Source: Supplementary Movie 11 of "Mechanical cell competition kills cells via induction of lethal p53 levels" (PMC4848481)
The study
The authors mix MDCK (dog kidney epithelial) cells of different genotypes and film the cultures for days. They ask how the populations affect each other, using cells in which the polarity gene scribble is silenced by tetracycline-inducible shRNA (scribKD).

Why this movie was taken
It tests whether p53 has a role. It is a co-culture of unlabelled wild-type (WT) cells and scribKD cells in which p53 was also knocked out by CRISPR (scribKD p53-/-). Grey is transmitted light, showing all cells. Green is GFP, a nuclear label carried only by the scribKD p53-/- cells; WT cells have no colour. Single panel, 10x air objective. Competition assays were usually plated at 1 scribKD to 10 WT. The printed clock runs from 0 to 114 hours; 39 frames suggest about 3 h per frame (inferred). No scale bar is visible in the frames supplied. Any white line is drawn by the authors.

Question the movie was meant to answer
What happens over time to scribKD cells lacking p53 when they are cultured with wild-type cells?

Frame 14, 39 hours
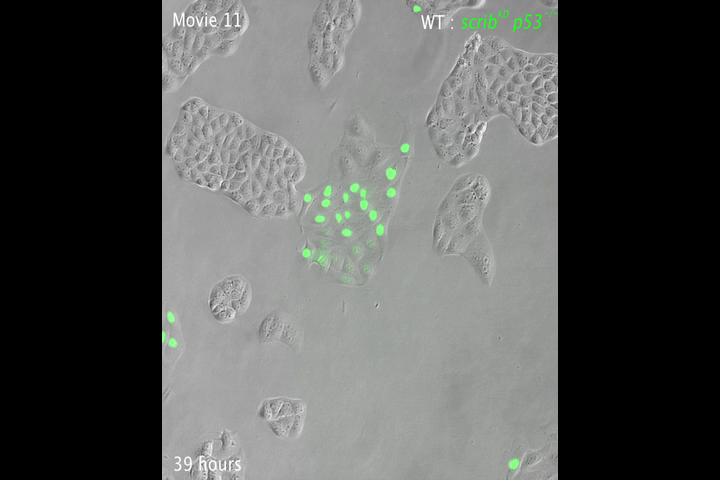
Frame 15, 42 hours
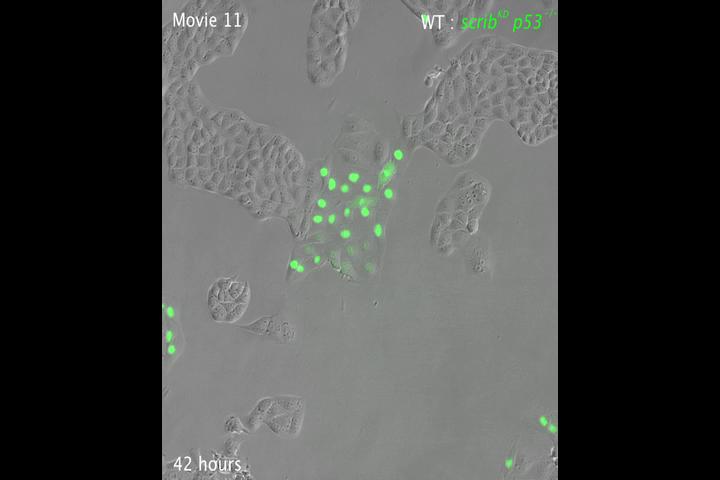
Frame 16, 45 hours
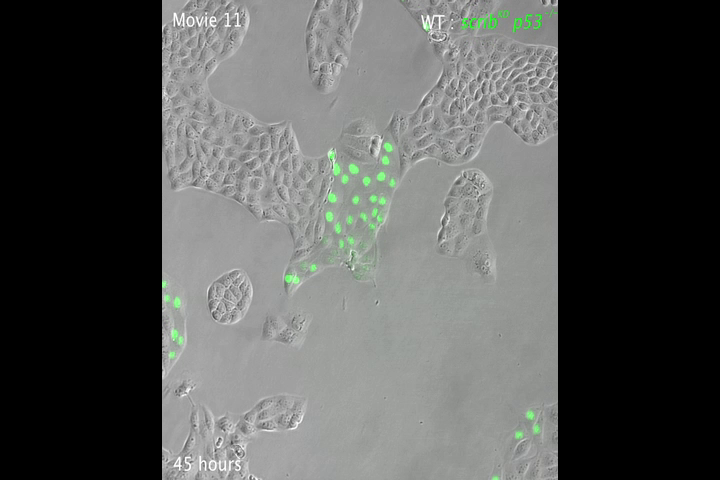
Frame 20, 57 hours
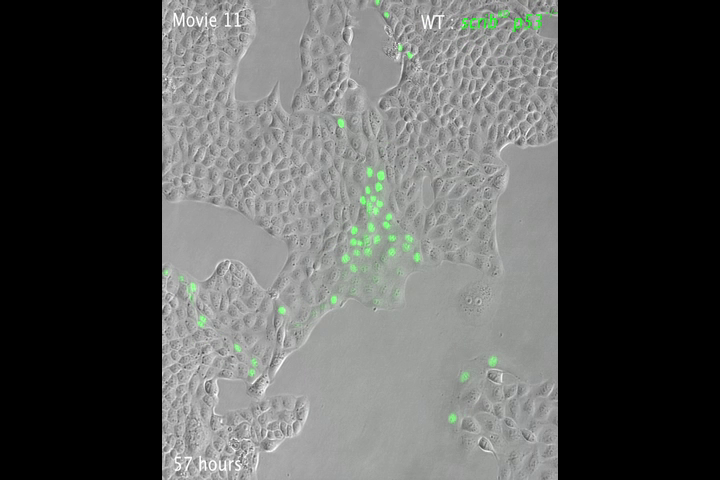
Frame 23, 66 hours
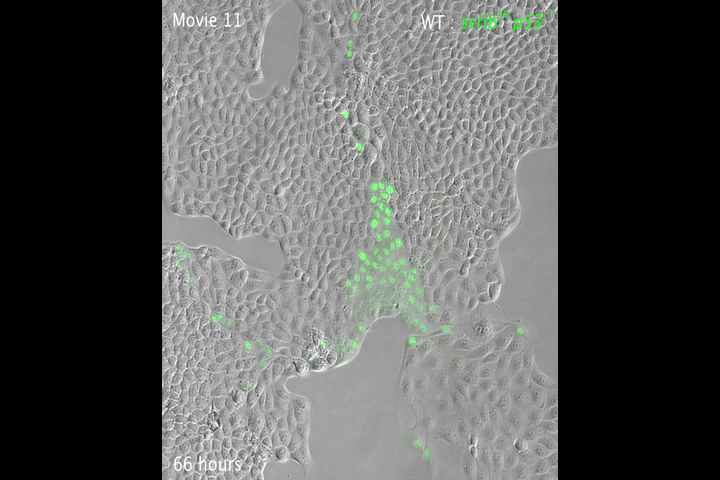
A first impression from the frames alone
Unlabelled flat cells attached to the mutant patch are compacted into the blebbed seam and may be hidden losers. These cells have no visible GFP, yet early on they are flat, elongated and loosely associated, unlike the compact bright-edged wild-type islands. They join the patch before wild-type sheets arrive, and their region is narrowed between merging sheets and becomes a seam of rounded, blebbed bodies. If they are GFP-silenced scribKD p53-/- cells, the GFP-based view underestimates p53-independent loss. If they are wild type, wild-type cells can be compacted too when trapped between sheets. The individual origin of each blebbed body is not resolved.

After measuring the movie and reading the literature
Flat unlabelled cells squeezed in a closing seam
In one field, a few flat, colourless cells that joined a patch of green mutant cells were squeezed between closing sheets of normal cells and at least one appeared to break up, but the movie cannot say whether they were normal cells or mutants without visible label.

The identity of the flagged cells was not tested and cannot be from this file: there is no wild-type label, no Scribble or p53 stain and no death reporter. What follows is one seam in one field.

When epithelial sheets close a gap, cells between them may be squeezed out. This movie was made to show that scribble-silenced cells survive this if they also lack p53. Two flat, colourless cells lie above the green patch at the start, become a small group, touch the patch at about 27-33 h and form a pale cap before wild-type sheets arrive at 42-45 h. Their green signal is at background at frames 11-12, where the same measure finds the dimmest mutant nuclei. The closing sheets narrow the cap to a strip of a few large bulging cells at 60-72 h. At least one looks granular by 69-72 h, and the strip is blebbed by about 78-90 h.

The seam is mixed: two green cells also lay in it, appeared as four nuclei and vanished by about 102 h. Texture cannot prove death, because the flat region on the right reaches the same value late. Single bodies cannot be traced to parents.

The genotype is open. For silenced mutants (about 35%): GFP in the patch falls into bright and dim nuclei, stained images show dim mutant nuclei, the cap looks like the patch, and green p53-null cells in the seam were lost too. For wild type (about 50%): the usual plating ratio favours it, another flat colourless colony here joins a healthy sheet, and the green column persists under strong packing, although that was not tracked and a swollen green cluster in it may be dying.

Neither answer would surprise. The source paper reports that raised p53 flattens wild-type cells and makes them losers (text and legends) and plots remaining death in crowded p53-null mutants (Fig. 3i). A commentary from the same group says flat, p53-high leader cells are eliminated after gap closure. Fig. 3j shows the same field, but no passage read comments on the cap. None of five other movies clearly repeats the event; Movie 12 has one ambiguous unlabelled cluster under ROCK inhibitor, and none uses this genotype.

What remains new is small: an uncommented instance, useful as a caution that GFP counts may not follow every cell that matters. A second-colour wild-type label with Scribble and p53 staining would settle it.

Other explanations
1. GFP-silenced scribKD p53-/- cells (about 35%). FOR: about 8-9 dim nuclei (medians about 26-31) beside 14-15 bright ones (about 118-120) at frames 12-14; dim GFP nuclei in the authors' stains; patch-like texture; GFP-positive p53-/- cells in this seam also disappear. AGAINST: silencing must be complete in both founders at frame 1; no patch nucleus was seen fading to zero; the plating ratio favours wild type.
2. Visible debris comes mainly from the GFP-positive seam cells or other debris (about 10-15%). FOR: GFP-positive cells are present and lost; debris lies at other seams; bodies cannot be assigned to parents. AGAINST: an unlabelled cell looks granular at frames 24-25 while the neighbouring GFP cells are intact.
3. Focus, contrast or crowding artefact (small for the narrowing, real for late texture). FOR: display changes at frames 15, 24, 26 and converging texture. AGAINST: outlines are visible across several frames at 21-25.

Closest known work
Nearest opened: PMC4848481 (source). Same: compaction and loss between wild-type sheets; p53-activated wild-type cells flatten and lose to p53-/- cells under Nutlin-3. Differs: labelled cells of known genotype, drug-induced p53.
PMC9091983 (commentary, opened): says flat, p53-high leader cells are eliminated by cell competition after gap closure, citing Kozyrska et al., Science 2022. Same: flat cells lost at a closed gap. Differs: p53 was measured there. The Science paper itself could not be opened.
PMC4417590 (abstract only): silencing of a lentiviral GFP reporter in haematopoietic progenitors.
Left as new: one uncommented instance of unlabelled flat cells compacted, with at least one apparent loss, beside a surviving scribKD p53-/- patch.

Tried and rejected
Hidden-GFP test: nothing above background in the cap at frames 11-12, with dim nuclei as a positive control; limited by chroma compression and a broad green background patch. Texture as a death measure: rejected, since the right flat region reaches the same value. Flatness as a genotype marker: rejected, chiefly on the right-hand colony here; Movies 7 and 12 agree by eye, but Movie 12 is under ROCK inhibitor and is a poor control. A large binucleate cell beside the right colony is seen to frame 24 and could not be identified by frame 26; its fate is unknown. Assigning blebbed bodies to parents: not possible.

